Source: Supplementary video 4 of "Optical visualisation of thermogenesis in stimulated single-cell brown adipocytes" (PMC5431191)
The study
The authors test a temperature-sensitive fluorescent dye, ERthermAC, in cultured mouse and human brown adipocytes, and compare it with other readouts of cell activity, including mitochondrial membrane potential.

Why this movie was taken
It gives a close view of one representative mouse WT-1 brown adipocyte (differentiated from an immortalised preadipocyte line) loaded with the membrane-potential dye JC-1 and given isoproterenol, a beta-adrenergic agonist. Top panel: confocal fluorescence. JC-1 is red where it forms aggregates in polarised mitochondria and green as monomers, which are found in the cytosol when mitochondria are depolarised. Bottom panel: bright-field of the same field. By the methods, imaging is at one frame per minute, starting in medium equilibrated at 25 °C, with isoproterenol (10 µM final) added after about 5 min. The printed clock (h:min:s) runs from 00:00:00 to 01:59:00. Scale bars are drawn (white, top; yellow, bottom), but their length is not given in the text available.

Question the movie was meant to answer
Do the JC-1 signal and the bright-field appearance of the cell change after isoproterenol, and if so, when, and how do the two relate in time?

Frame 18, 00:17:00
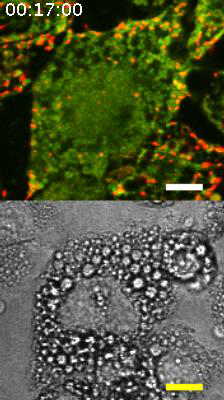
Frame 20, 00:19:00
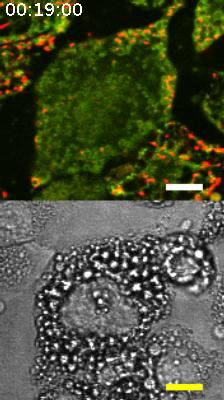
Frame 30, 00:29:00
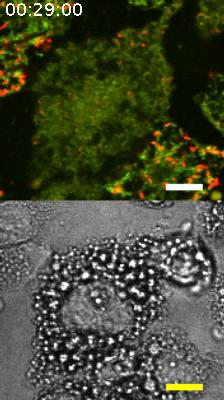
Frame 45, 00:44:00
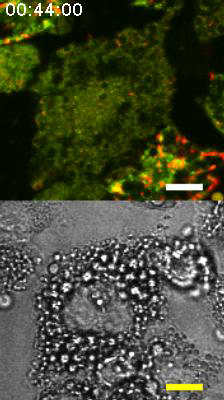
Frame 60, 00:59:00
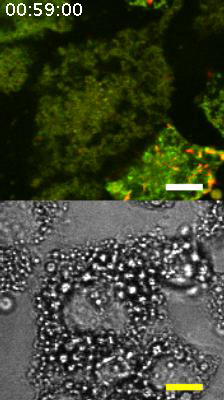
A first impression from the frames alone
Mitochondria reorganise for about half an hour before the abrupt collapse. Seen: early on, this cell carries mostly punctate JC-1 aggregates. From about 27-34 min its interior mitochondria gather into large mixed-signal clumps, while those at the far margin become longer and rod-like (clear at 37-54 min). The clumped interior loses aggregates first and the elongated margin last (57-61 min). Known: fission is reported in brown adipocytes given noradrenaline plus palmitate, so elongation before collapse is not the expected picture. Inference: the lag may be an active phase in which mitochondria split into a peridroplet or perinuclear clump and a fused peripheral set with different resilience. Out-of-plane movement or flattening could mimic elongation.

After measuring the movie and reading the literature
Apparent mitochondrial regrouping may be a viewing-plane shift
In one fat cell, mitochondria seem to clump and some look longer about 25 minutes before they lose their charge, but the clump lies over the nucleus, so the microscope is more likely seeing a different level of the cell than a planned reorganisation.

Two tests this explanation needs cannot be run: there is no z-stack, and no vehicle JC-1 movie. A third, for a focus shift across the field, came out mostly negative: 3 of 9 other regions change when the target cell does. My reading is therefore a leaning, about 60%, for one cell.

What is seen. In the lower-right adipocyte (1 of 1; Video 4 is cropped from Video 3), the largest interior red object doubles from about 50 to 105 pixels, and one patch of margin becomes rod-like, aspect ratio 2 to 4. Both changes fall mostly in frames 30-36. The margin as a whole does not lengthen; it held long objects from the start. Collapse runs interior first, margin last, by a few minutes.

Why I doubt a reorganisation. The nucleolus in bright-field barely moves, yet JC-1 signal over it nearly doubles between frames 29 and 41 and returns by frame 60. Mitochondria are not in the nucleus, so they lie above or below it. Either the plane or the mitochondria moved. One round particle outside the cell brightens and dims in step (detrended r=0.88, frames 22-54; surrogate p=0.002), which favours a change in viewing level. The nuclear signal also begins to fade before the interior red/green ratio does.

What speaks against me. The window was chosen after looking; other windows give r from -0.33 raw to 0.76 detrended. Of 1047 discs elsewhere, 30 match the nuclear signal as well as the particle does, and 198 go strongly the other way. Only 2 of 4 specks agree. The rods outlast the particle's dimming. Real movement over the nucleus, without fusion, remains at 27%.

The first reader's active programme gets 8%: no other late cell shows it, 0 of 2 in Video 3 and 0 of 3 human cells in Video 6. Cause is untested throughout.

The source paper plots colour ratios, not mitochondrial shape, in Figs 3, 4, 6 and S10. The nearest opened paper, PMC5518710, places fission with the isoproterenol-induced wave, not before it; PMC3983686 describes the wave. That explains the collapse order. What is left as new is an unproven clump and a patch of rods in one cell. Z-stacks with a potential-independent matrix marker would decide.

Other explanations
1. Real movement of mitochondria over or under the nucleus, without fusion or fission, as the cell changes shape after neighbours pull away: about 27%. For: nucleolus steady, rods persist, field-wide focus test mostly negative (6 of 9 regions). Against: the particle outside brightens in step; the clump fades before collapse.
2. Active programme of interior clumping/fission and marginal fusion before collapse (first reader's idea): about 8%. For: one margin box is rod-like for over 20 min. Against: whole margin not longer; 0 of 5 other late cells; single plane and potential-dependent dye.
3. JC-1 or display effect, other: about 5%. Saturated red pixels are about 1-2% and interior R/G is 0.88-0.95 in frames 31-53.
The collapse order fits the published intracellular depolarisation wave; two mitochondrial sets with different resilience are not needed, though not excluded.

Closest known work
Nearest: PMC5518710 (opened, passages). Same: isoproterenol on brown adipocytes, a phase before the depolarisation wave. Differs: in that phase pH rises with moderately increased potential, and fission, swelling and depolarisation begin only with the wave; no pre-wave elongation or clumping in the passages read.
PMC3983686 (opened, passages). Same: depolarisation crosses the cell as a wave (12 µm/min), within minutes. Differs: noradrenaline plus palmitate, TMRE/MTG; fragmentation follows depolarisation in the wave; no pre-collapse elongation in the passages read. It also reports fragmentation without depolarisation under Orlistat.
PMC7797917 and PMC13373242 (search abstracts only): peridroplet mitochondria; detachment of mitochondria from droplets on adrenergic stimulation.
Left as new: only an unproven supranuclear clump and one patch of rods, in one cell.

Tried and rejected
Whole-margin elongation: not found. Repeat in 5 other late cells (2 in Video 3, 3 in Video 6): not found, while the same detector found the target clump and rod box. JC-1 colour change as cause: interior R/G flat. Saturation: 1-2%. Field-wide focus shift: 3 of 9 other regions only. Specks: 2 of 4 in phase. High-frequency content: mixed signs. Particle area: noisy. Bright-field sharpness: no clear step. Return-to-frame-30 similarity: weak, e.g. 0.71, 0.73, 0.75 at frames 41, 46, 53 in one cell.

